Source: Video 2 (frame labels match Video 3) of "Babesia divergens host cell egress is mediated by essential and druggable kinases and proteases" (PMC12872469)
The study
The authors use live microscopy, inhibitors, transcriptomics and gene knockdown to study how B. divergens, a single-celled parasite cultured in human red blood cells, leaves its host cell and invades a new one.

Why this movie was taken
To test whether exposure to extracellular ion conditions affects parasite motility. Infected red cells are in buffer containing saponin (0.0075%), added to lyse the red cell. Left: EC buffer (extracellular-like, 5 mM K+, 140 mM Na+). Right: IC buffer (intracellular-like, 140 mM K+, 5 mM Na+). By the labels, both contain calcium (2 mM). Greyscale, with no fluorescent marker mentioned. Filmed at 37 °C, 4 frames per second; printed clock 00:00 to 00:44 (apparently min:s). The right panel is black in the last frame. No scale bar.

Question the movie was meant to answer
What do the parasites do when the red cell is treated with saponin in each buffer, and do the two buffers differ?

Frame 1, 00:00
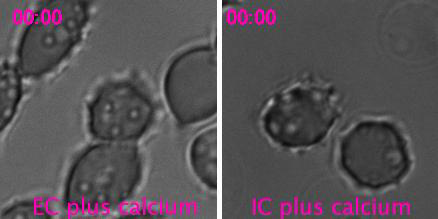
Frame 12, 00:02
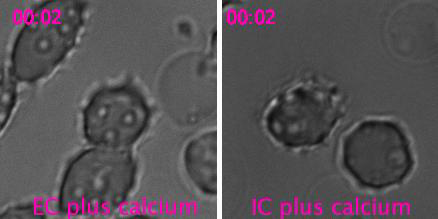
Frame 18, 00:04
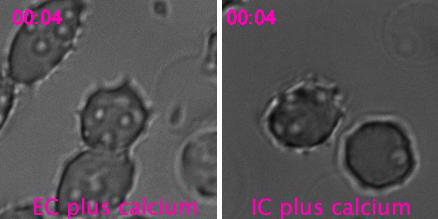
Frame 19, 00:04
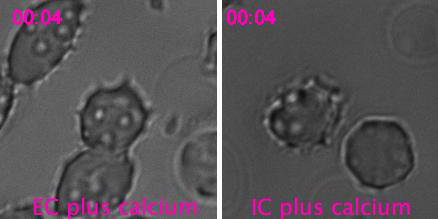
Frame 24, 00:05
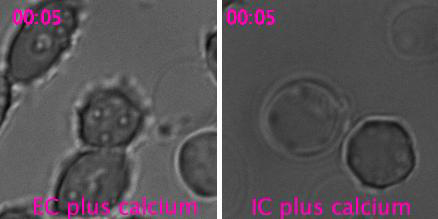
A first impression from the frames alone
Hosts that lyse abruptly release moving parasites; hosts that leak slowly hold parasites that never travel. Seen: three hosts lose haemoglobin within roughly 1 to 2 s (first EC around frames 6-16, first IC around 19-24, upper EC around 98-103), and parasites travel from each. Two hosts pale over several seconds (EC side host from about frame 36, second IC host about 42-57), and the lobed body or parasite in each never travels. The pattern holds in all five hosts and crosses the two buffers, so lysis kinetics sort the outcome better than potassium and sodium do. Inference: a sudden calcium step may trigger motility while a slow ramp lets the parasite adapt; or hosts carrying mature parasites may be more fragile; or motile parasites may help open the membrane. Five hosts are few, so this could be chance.

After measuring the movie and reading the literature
Parasites move from some saponin-lysed hosts, not others
When red cells were opened with saponin in calcium, three of five hosts released moving Babesia and two held parasites that never travelled, a split the paper already counts as roughly half and half; whether hosts that empty faster are the ones that release movers cannot be settled, because the emptying time of one of the two still hosts is too blurred by focus to rank.

The test the claim needs, a trustworthy emptying time in every host, could not be completed. What follows covers five hosts in one movie.

Babesia divergens must leave one red cell to enter another. Here saponin opens the cell in calcium, and the question is whether the parasites then move. The first reader proposed that abruptly bursting hosts release movers and slowly leaking hosts keep still parasites.

Movement is seen in three of five hosts, two in EC and one in IC buffer, at roughly 10-45 px/s. Two parasites from one EC host go opposite ways, so flow is unlikely. In the second IC host the parasite stays and only changes shape; the EC side body drifts with the field.

Emptying speed is weaker. The movers' hosts lose haemoglobin in about 1 to 1.75 s (medians) and the second IC host in about 3.5 s. The EC side host cannot be ranked: it gives 1.6 s with one set of baselines and 2.75 s, anywhere from 0.5 to 3.75 s, across reasonable ones, because focus changes as it fades. With the first value the pattern breaks (p = 0.4); with the second it holds in five of five, where the best possible p is 0.1. The data neither establish nor exclude it.

In the first IC host all four parasites moved, two escaped, and two crawled on the ghost and stopped there. Movement was shared within the host; escape was not. Retained siblings are known from untreated egress (PMC6148197).

The calcium-free movie, apparently swapped in file order, has four of four measured hosts with no travel and falls of 2.25-5.0 s. It agrees in direction but cannot separate leak rate from calcium.

The source paper already reports most of this. Fig. 1e shows about half of parasites motile in either calcium buffer and none without calcium, so two still hosts in five are expected whatever the potassium and sodium. Older parasites respond more readily to 8-Br-cGMP (Fig. 1d). Differences in readiness between hosts are my best account (about 55%), inferred because nothing marks stage here.

A link between opening and escape remains possible. ASP3 knockdown both slows lysis and reduces escape in 8-Br-cGMP egress (Fig. 4a,b), and the paper's model has lytic secretion and calcium influx reinforcing each other. So responsive parasites could hasten emptying, reversing the first reader's cause. Neither cause is tested here. Many hosts in calcium, staged by DNA and filmed at fixed focus, with lysis time and motility scored separately, would decide it.

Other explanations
1. Responsive parasites speed host opening by secreting lytic factors, so fast emptying is a consequence: about 18%. For: Extended Data Fig. 5 draws lytic factors and calcium influx as positive feedback; in Fig. 4a,b, ASP3 knockdown slows deformation-to-lysis (about 2.6 to 4.8 s) and lowers escape (about 71 to 45%) together; no-calcium hosts fell in 2.25-5.0 s. Against: Fig. 4 is 8-Br-cGMP egress, not saponin; different sessions; saponin already lyses.
2. A sudden calcium step triggers motility and a slow ramp does not: about 10%. For: IC2 slow and still; wider-set medians order 5 of 5 hosts. Against: EC side unrankable; haemoglobin loss does not measure calcium entry, and calcium probably enters earlier (inference).
3. Movers tear the host mechanically: about 3%. Against: clear travel in IC1 and EC upper begins as or after haemoglobin is lost; cytochalasin D parasites still permeabilise hosts.
4. Chance plus focus and ROI error: about 14%. For: p between 0.1 and 0.4 with five hosts; EC side spans 0.5-3.75 s.

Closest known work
PMC12872469 (source, opened): same experiment and same mixed outcome in Fig. 1e; Fig. 4a,b pairs slower lysis with less escape in ASP3 knockdown, but under 8-Br-cGMP. Left as new: only a possible link between saponin emptying time and motility, not established here. PMC10002801 (preprint, opened): same result; says motility is not needed for lysis but a contribution cannot be ruled out. PMC6148197 (Sevilla 2018, opened): untreated egress with some merozoites released and others retained or trapped at the same host (27.8-36.5% not released for three stages), as in IC1; no saponin, calcium test or leak-rate measure. PMC4223073 (Toxoplasma, acid and potassium; abstract only). Searches on rate of calcium rise and saponin-released Babesia showed no match in titles or openings.

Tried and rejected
Rejected on a second check: my earlier claim that EC side empties as fast as the movers' hosts (it held for one baseline choice only), and my earlier claim that IC1's retained parasites show that leak rate does not set motility (they moved first). Sigmoid fits failed for EC upper and lacked baselines for EC first. Fixed-ROI traces drift off the cells. EC upper's gradual paling before frame 96 is largely focus, since the intact upper-left cell pales too. Frozen-frame check clean before the blank tail; difference jumps at 18 right and 139 left. Automatic tracks of EC side and of IC2 after about frame 104 jumped and were discarded. Cytochalasin D movie not measured for lysis speed: frames too sparse.

